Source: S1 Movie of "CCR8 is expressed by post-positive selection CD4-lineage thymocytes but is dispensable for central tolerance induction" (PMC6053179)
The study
The authors ask whether the chemokine receptor CCR8 has a role in the mouse thymus, including in where developing T cells (thymocytes) go, how they move and how they are selected. They compare normal (Ccr8+/+) mice with mice lacking the receptor (Ccr8-/-).

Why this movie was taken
It compares the two genotypes side by side in the same living tissue. CD4 single-positive thymocytes were purified from each genotype, labelled with different dyes (Indo-1 or CMTPX red), mixed 1:1 and placed on a live thymic slice from a pCX-EGFP mouse, then incubated 1–2 h at 37°C before two-photon imaging. Pink: Ccr8+/+ cells. Green: Ccr8-/- cells. Cyan: EGFP of the slice; its intensity and the shape of the GFP+ cells are used to tell cortex from medulla, but no boundary is drawn in the movie. Single panel; maximum intensity projection through 40 µm, one frame every 15 s, clock 0 to 14 min 45 s. Scale bar 50 µm.

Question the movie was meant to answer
Where in the slice are the cells of each genotype found, and how do they move?

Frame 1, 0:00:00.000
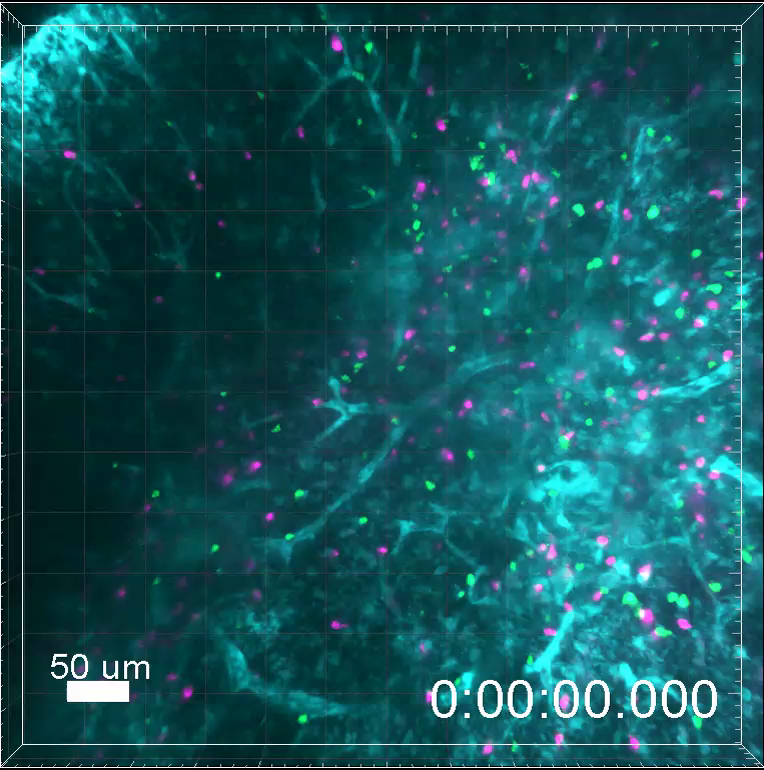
This is living mouse thymus, where T cells mature in two compartments. Thymocytes are positively selected in the cortex. The CD4 single-positive survivors then enter the medulla, where antigen-presenting cells test them for self-reactivity. Other work shows that they are drawn there largely by CCR7, with CCL21 from the medullary stroma as the ligand that matters most (PMC12717634), while CCR4 acts mainly on earlier thymocytes, soon after positive selection (PMC10325719). CCR8 is another candidate guide, so wild-type and Ccr8-/- CD4 cells were mixed to compete in the same tissue, exposed to the same cues.

EGFP shows the host architecture: a dim area crossed by slender, branching processes and probable capillaries, most likely cortex, grades into a region crowded with bright, irregular stromal or dendritic-like cells, most likely medulla. The bright patch at the opposite corner could be another medullary lobe or the capsule edge.

The thymocytes have already had 1–2 h to enter and migrate, so this is a partly sorted population. Both genotypes are concentrated in the EGFP-rich region: roughly four-fifths of detectable wild-type cells and three-quarters of Ccr8-/- cells lie in the brighter half of the tissue, so Ccr8-/- cells can evidently occupy it. Detectable wild-type cells outnumber mutants overall by about 1.4 to 1, so their greater number does not by itself mean preference for either area. Some cells are elongated, suggesting polarised crawling, but movement cannot be judged yet. Apparent contacts with stroma may only be overlap in the 40 µm projection.

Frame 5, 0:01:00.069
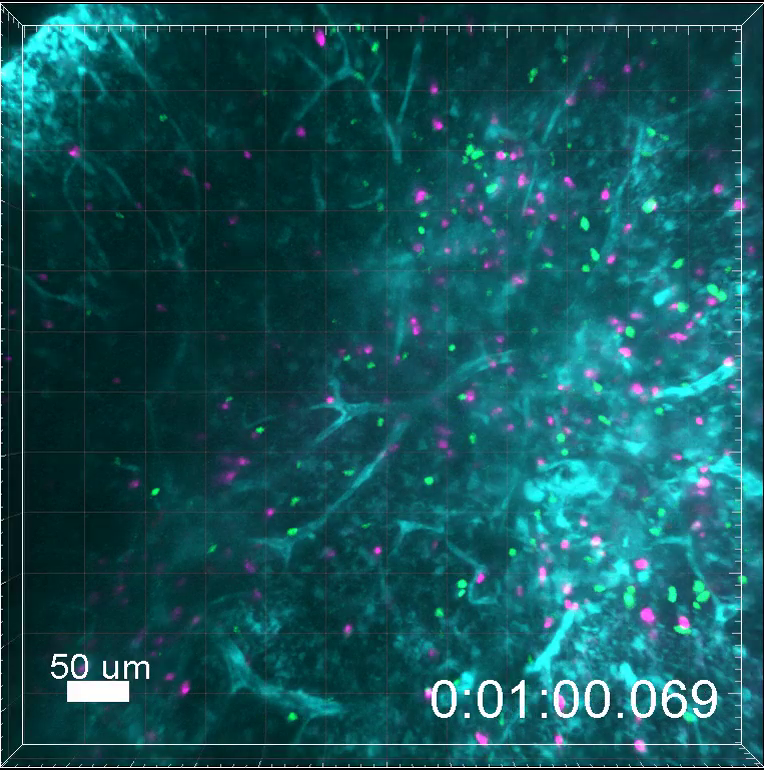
CD4 thymocytes of both genotypes are crawling through a host framework that stays in place. The vessel-like tubes and branched EGFP+ cells barely shift, so the cells' displacements reflect their own motility rather than slice drift. A wild-type cell near the cortex-like edge advances steadily by about 13 µm. In the medulla-like region, a Ccr8-/- cell shows little net movement at first, then covers a similar distance while elongating. These few tracks suggest that CCR8 is not essential for crawling, which is probably driven by actin growth at the front and myosin contraction at the rear.

Motility varies within each genotype: some cells barely leave their spot, while Ccr8-/- cells in a nearby cluster rearrange. Pauses could reflect adhesion to stroma, testing of self-antigen, damaged cells or movement in depth, and the projection cannot separate these. Paths point in different directions, with no visible stream toward the medulla. The overall distribution holds after one minute, so local exploration dominates so far, and a genotype difference in speed cannot yet be judged.

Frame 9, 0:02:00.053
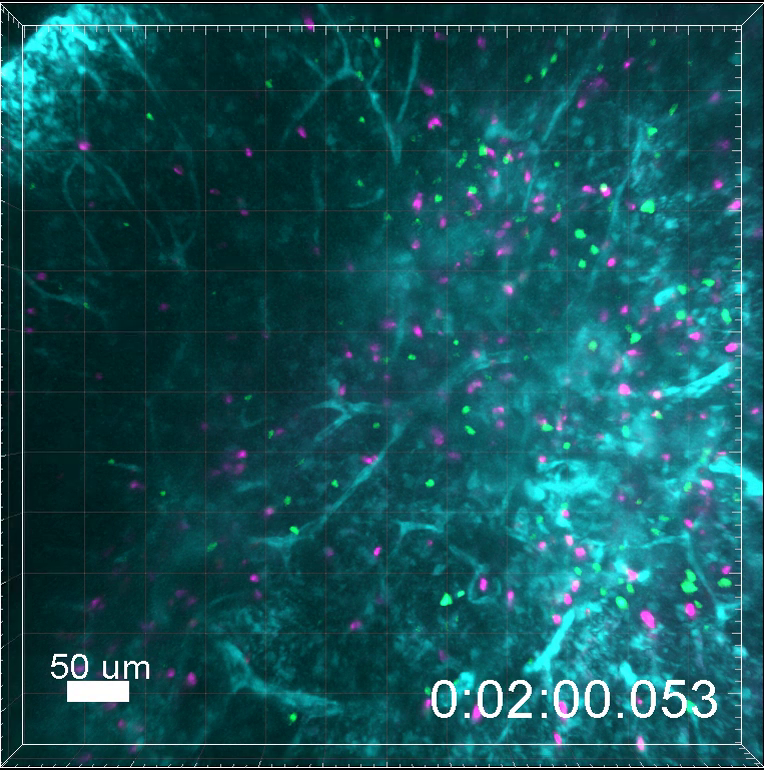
CD4 thymocytes of both genotypes are still searching the tissue individually, and cells exposed to much the same surroundings behave differently. In the medulla-like region, one wild-type cell beside the bright stroma crawls steadily about 17 µm over the minute. A close neighbour travels nearly as far on a different heading, while a third stays almost in place. A global chemokine gradient alone would not readily explain this. More likely, CCR7-type signals sustain motility while stromal contacts and internal polarity set each cell's path. In another slice study, loss of CCR7 slowed mature CD4 cells, and loss of CCR4 and CCR7 together made paths straighter (PMC10325719), so these receptors seem to promote fast, winding search.

Ccr8-/- cells show the same range: the compact upper cluster spreads apart, whereas a lone cell farther down barely moves. A large wild-type cell deep in the medulla-like region also holds its position, so pausing is not specific to loss of CCR8. The cortex-side wild-type cell keeps its course, but more slowly. Neither population has visibly redistributed between compartments.

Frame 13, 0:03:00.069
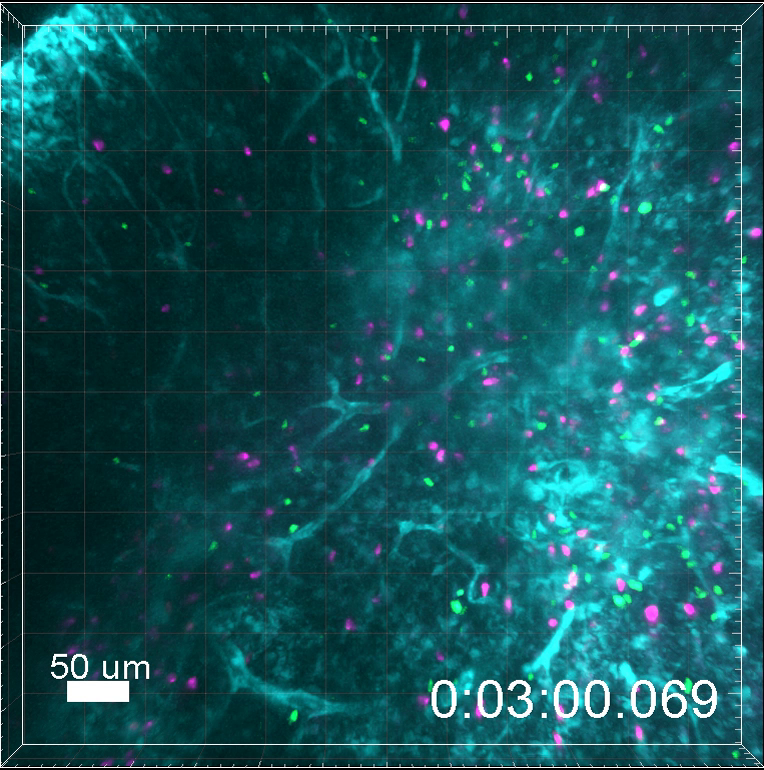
CD4 thymocytes keep exploring along separate paths rather than streaming between compartments. Just beside the bright medulla-like stroma, three wild-type neighbours part: two crawl about 10 µm in roughly opposite directions, while a third covers a similar distance early and then slows. In the dim, probably cortical area, two wild-type cells likewise move 10–12 µm on opposing courses. This strengthens the case for local steering by contacts and internal polarity over a shared gradient.

Stationary cells of both genotypes remain scattered, including several in the dim and border areas, so pausing is neither a medullary nor a Ccr8-/- property. The large wild-type cell deep in the medulla-like region still stays put, perhaps arrested on a stromal partner or unhealthy.

Ccr8-/- cells can still move and deform: one shifts about 10 µm, and another stretches between two wild-type cells and stays there for roughly 30 s. That could be crowding at a shared niche or only overlap in depth. The distribution of both genotypes is essentially unchanged.

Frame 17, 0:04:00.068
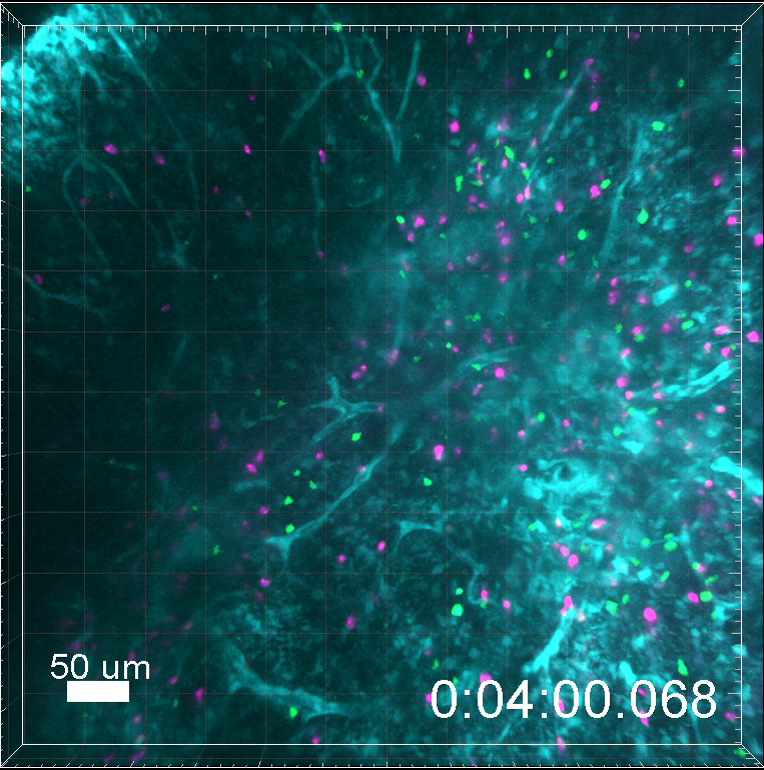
CD4 thymocytes are still mixing arrest with directed bouts of crawling, and over this minute the two genotypes again show overlapping ranges. In the bright, medulla-like stroma, a wild-type cell crawls steadily about 15 µm and ends elongated along its path, while a nearby Ccr8-/- cell covers about 14 µm on a nearly opposite sideways heading. Persistent polarity without CCR8 probably reflects sufficient drive from other receptors, such as CCR7.

Another wild-type cell moves about 15 µm to join two wild-type neighbours, and one farther out waits roughly 30 s before shifting about 9 µm, so some pauses are reversible. The large wild-type cell remains in place. Its prolonged arrest fits a lasting stromal contact or poor health better than a brief pause.

In the dim, probably cortical area, one wild-type cell travels about 17 µm toward the EGFP-rich region while its neighbour stays put. One such track is not a stream, and neither genotype has visibly changed compartment.

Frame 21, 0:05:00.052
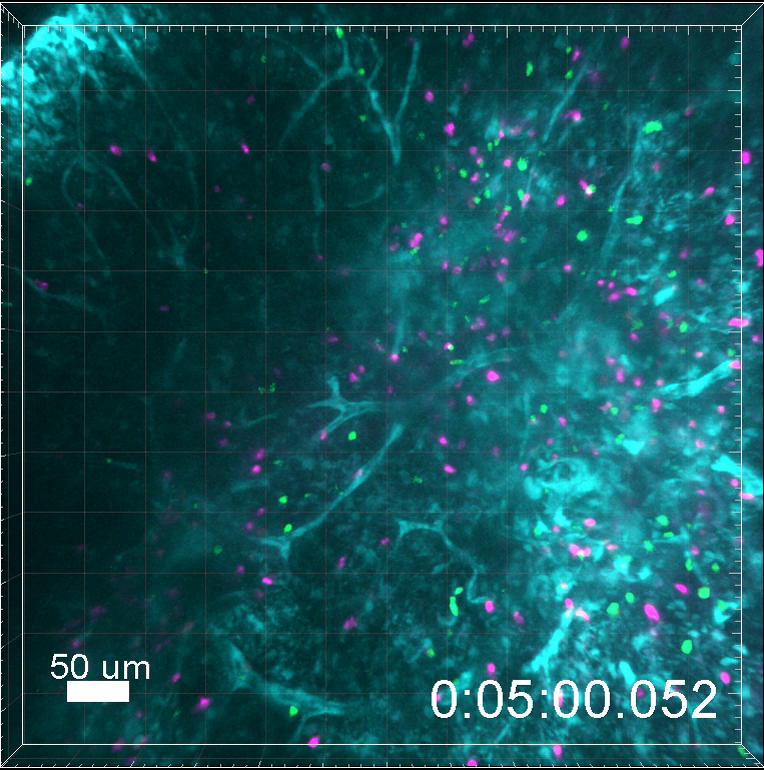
CD4 thymocytes are still searching locally, and the clearest change is in how they meet and part. Near the cortex-facing edge of the EGFP-rich region, what appeared to be one large wild-type cell resolves into two cells, which move apart steadily until they are about 23 µm from each other. They had probably been touching or overlapping in depth; division is less likely, since mature CD4 cells seldom divide and no rounding precedes the split.

Farther in, a Ccr8-/- cell reaches a wild-type neighbour within 15 s and stays beside or over it for the rest of the minute. The two may share a stromal partner, but the projection cannot confirm contact.

A nearby Ccr8-/- cell stretches sideways while shifting only about 7 µm, whereas another stays in place. Wild-type cells vary as much: one moves about 9 µm toward a small group, and the deep, large cell remains arrested but elongated. Shape change without travel suggests adhesion or probing. Neither genotype has visibly redistributed.

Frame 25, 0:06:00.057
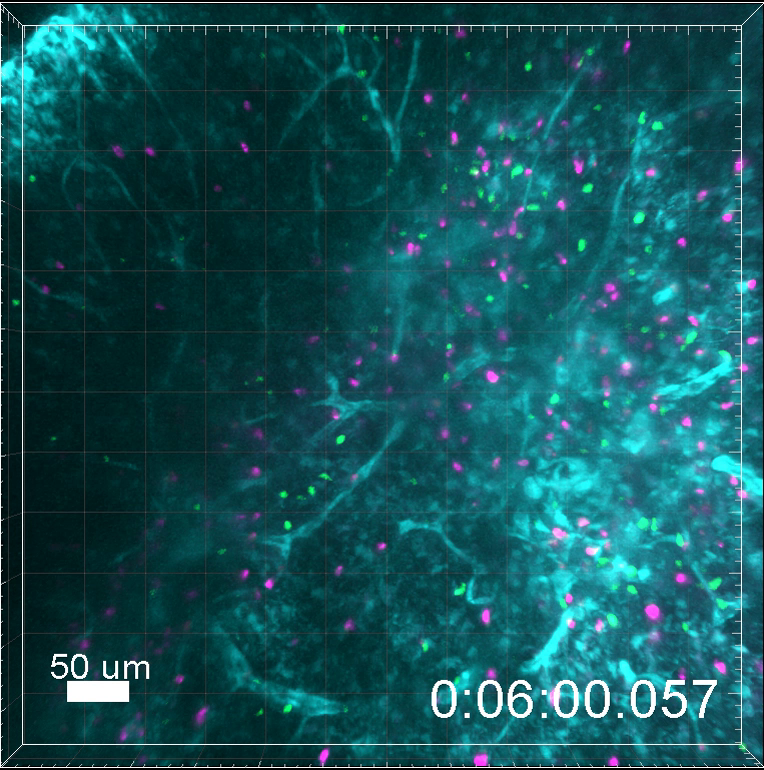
CD4 thymocytes of both genotypes keep making short-lived associations as they search. In the brightest medulla-like stroma, two touching or overlapping wild-type cells part steadily to about 30 µm. One does most of the travelling, with a clear shift already after 30 s, while its partner moves only about 7 µm. A broad Ccr8-/- profile near the upper vessel also resolves into two cells, and close to it a mixed pair appears to separate, the wild-type cell leaving while the mutant stays. Elsewhere, wild-type cells draw together into a tight group. This turnover suggests brief visits to shared stromal sites more than stable clusters, although overlap in depth could mimic both.

A Ccr8-/- cell in the bright stroma crawls sideways about 15 µm, so mutant cells still sustain directed runs. The deep, large wild-type cell rounds up without moving, which argues against active probing and leaves poor health or lasting arrest possible. Neither genotype has visibly changed compartment.

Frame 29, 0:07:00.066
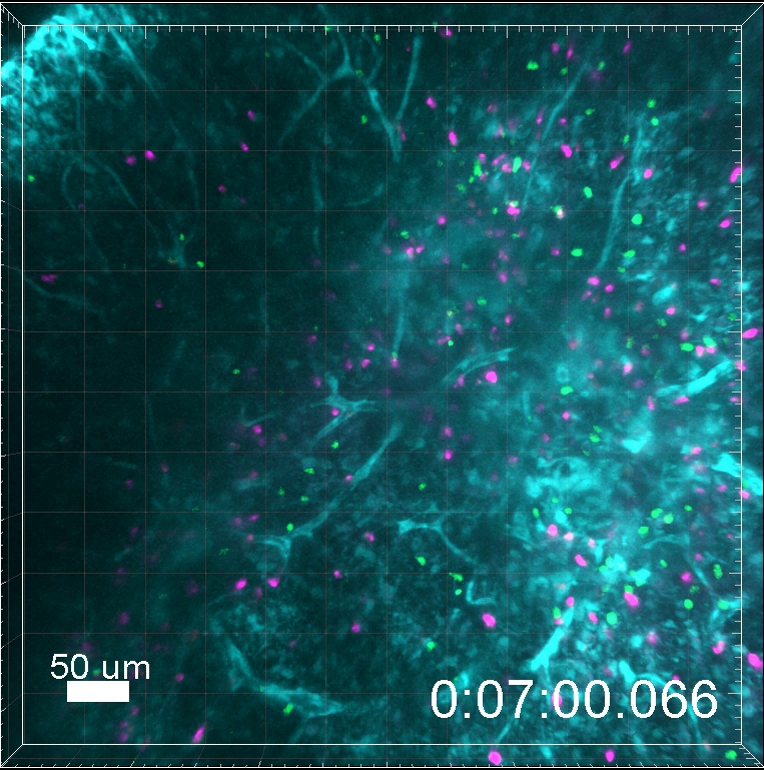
Arrest in CD4 thymocytes is proving reversible, even when prolonged. The large wild-type cell deep in the medulla-like region, which had rounded up, leaves its site, slowly at first, then elongates and crawls steadily, covering about 20 µm in the minute. This weakens my earlier suggestion that it was unhealthy. It more likely released a stromal contact and repolarised, with actin driving the front again.

Its leading end reaches a Ccr8-/- cell that holds its place throughout, and by the end of the minute the two signals touch; another mutant close by also stays put. Wild-type cells beside the bright rod-like host structures barely move either, so retention here is shared by both genotypes. A nearby wild-type cell brightens almost in place before shifting, probably rising from deeper tissue.

In the dim, probably cortical area, a wild-type cell moves about 12 µm toward a stationary neighbour, while a Ccr8-/- cell becomes visible near a branched host cell, perhaps also from depth. Mutants are therefore not excluded there, and overall compartment distribution is unchanged.

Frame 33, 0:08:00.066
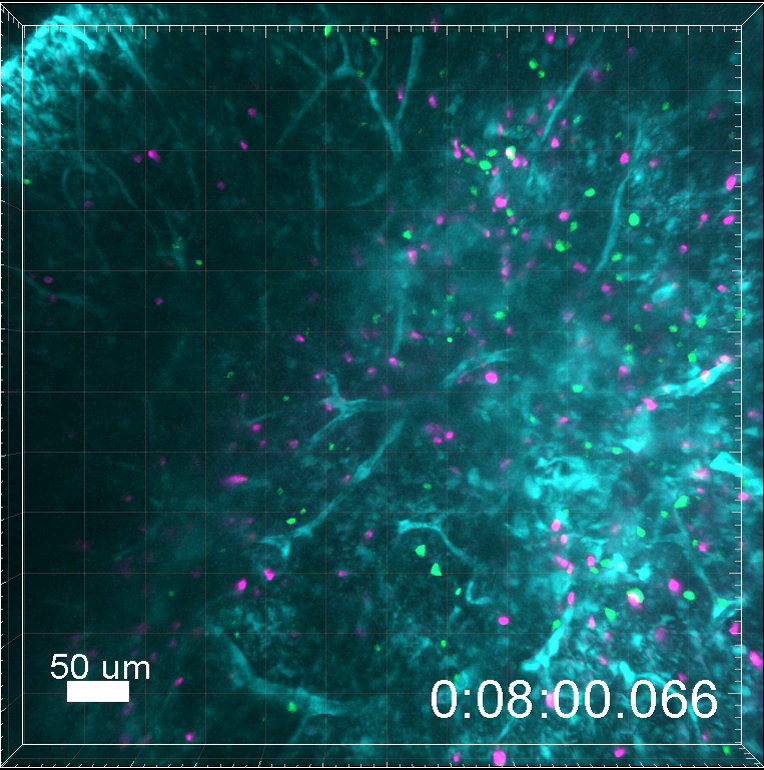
CD4 thymocytes are converging on particular medulla-like sites this minute, and the host framework may be guiding some of them. One wild-type cell crawls along the edge of a bright rod-like host structure for roughly 25 µm, fast at first, then slows as it meets another wild-type cell that has been held at the rod's end. Another wild-type cell, already moving a minute ago, travels about 20 µm onto the same rod. The rod is probably a vessel or stromal strand that offers an adhesive track, although position along it in depth is unresolved. At a second bright rod, nearer the large wild-type cell, the wild-type cell at its tip stays held, so retention continues there.

The large wild-type cell stops again after its run, moving hardly at all from where it touched a mutant. A Ccr8-/- signal closes the last 10 µm or so and by 45 s overlaps it, staying there. Two other wild-type cells close up nearby. A shared antigen-presenting cell could hold both partners, but none can be identified here.

A wild-type cell beside an oblique vessel-like fragment stays fixed throughout, so arrest persists amid active neighbours. Neither genotype has visibly redistributed between compartments.

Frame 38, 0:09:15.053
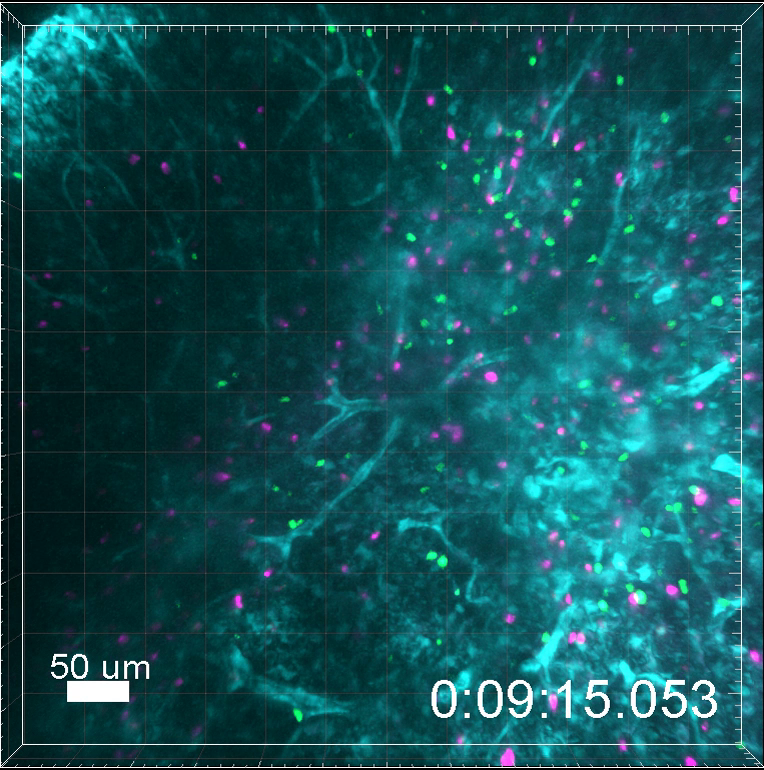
CD4 thymocytes are forming associations that differ greatly in lifetime. Deep in the medulla-like region, the Ccr8-/- cell that overlapped the large wild-type cell last minute stays beside or over it for all 75 s, and the wild-type cell stays arrested while their neighbours keep moving. Beside a bright wedge of host tissue farther along the medulla-like region, a different wild-type cell, which had just brightened as if rising from depth, moves about 19 µm, overlaps a Ccr8-/- cell by 60 s and is still next to it at the end. Mixed pairs like these could form at a shared antigen-presenting cell or by chance crowding; the projection cannot confirm contact.

Two Ccr8-/- cells at the darker margin close from about 20 to 10 µm apart within 30 s, then stay together, so loss of CCR8 does not prevent either travel or pausing.

The wild-type cell on the rod leaves it sideways, slowly and then faster, covering about 25 µm. This weakens my suggestion that the rod acts as an adhesive track. The fixed wild-type cell by the oblique vessel remains arrested, and neither genotype has visibly changed compartment.

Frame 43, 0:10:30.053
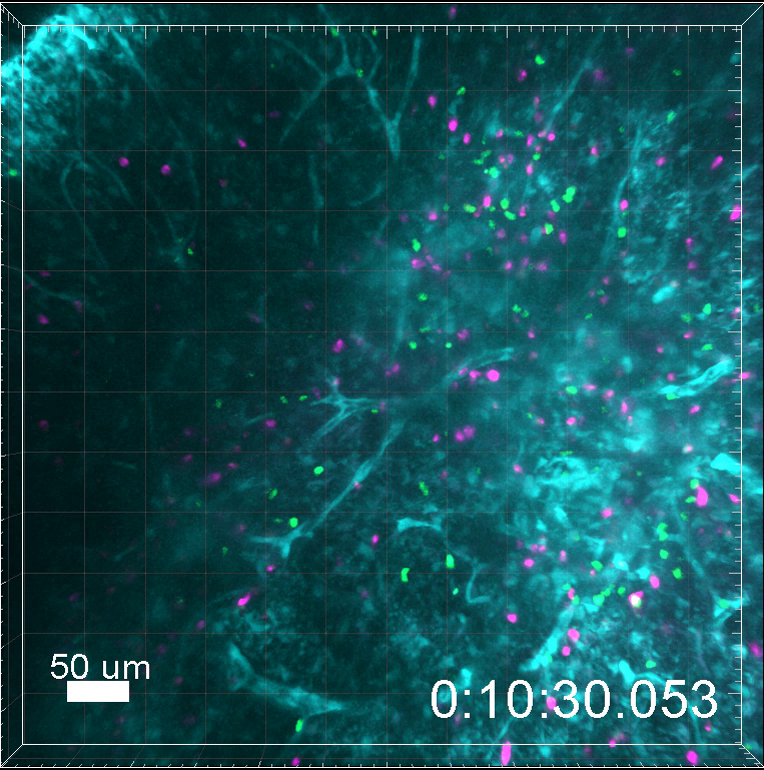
CD4 thymocytes continue to form associations of very different durations, and loss of CCR8 neither prevents nor prolongs them in any consistent way. At the darker margin, the two Ccr8-/- cells that had come together part steadily from about 10 to nearly 40 µm. One does most of the travelling, mainly in the first 45 s, then slows. This looks like a brief encounter followed by renewed crawling.

Deep in the medulla-like region, the earlier mixed pair stays fixed with overlapping signals, now for over two minutes. A shared antigen-presenting cell could hold both, but cells stacked in depth would look the same.

Beside a vessel-like strand, a wild-type cell advances about 20 µm, then stops roughly 20 µm from a nearly stationary Ccr8-/- cell, so it pauses without obvious contact between thymocytes. The wild-type cell at the oblique vessel also remains arrested, even as wild-type neighbours move near it. Compartment distribution is unchanged.

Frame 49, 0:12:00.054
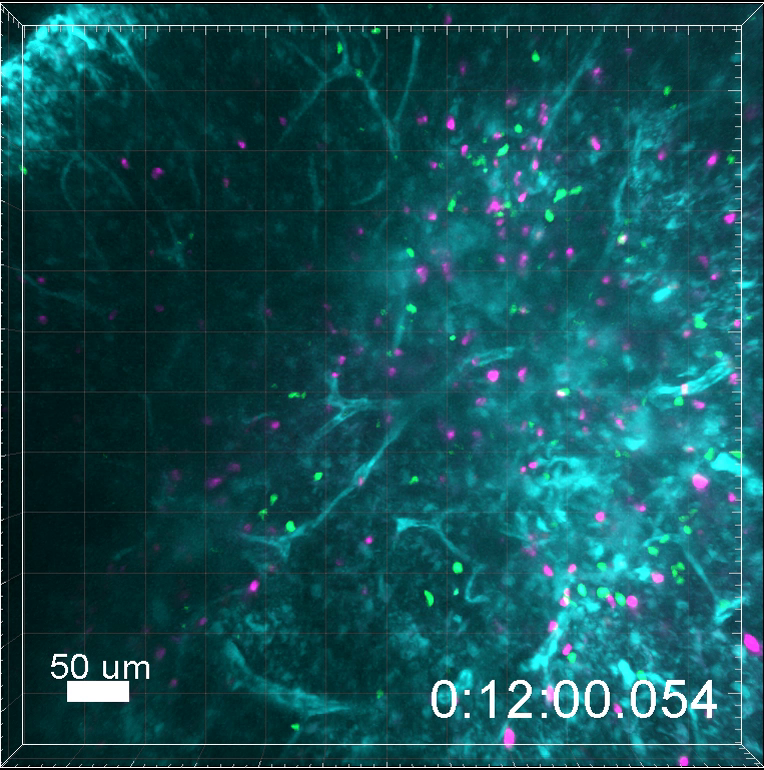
CD4 thymocytes are exchanging partners at the same medulla-like sites, and even the longest association is now loosening. The large wild-type cell deep in the bright stroma and its Ccr8-/- partner keep overlapping signals until about 11:15. A mutant then becomes distinct beside the wild-type cell, which barely moves, leaving them about 10 µm apart. Contact there was long but reversible, whether they shared an antigen-presenting cell or were only stacked in depth. The wild-type cell's second arrest outlasts that overlap, so it does not depend on continued overlap with that mutant.

Meanwhile, the wild-type cell that had paused short of a Ccr8-/- cell by the vessel-like strand resumes crawling, and the two signals now overlap. Near the rod-like structure, another mixed pair overlaps for roughly 30–45 s before becoming distinct. Such turnover fits serial scanning of stromal partners by both genotypes.

Beside the bright wedge of host tissue, another large wild-type cell creeps only about 10 µm in 90 s, and the one at the oblique vessel remains arrested. The compartment distribution has not visibly changed, so nothing yet points to CCR8-dependent positioning.

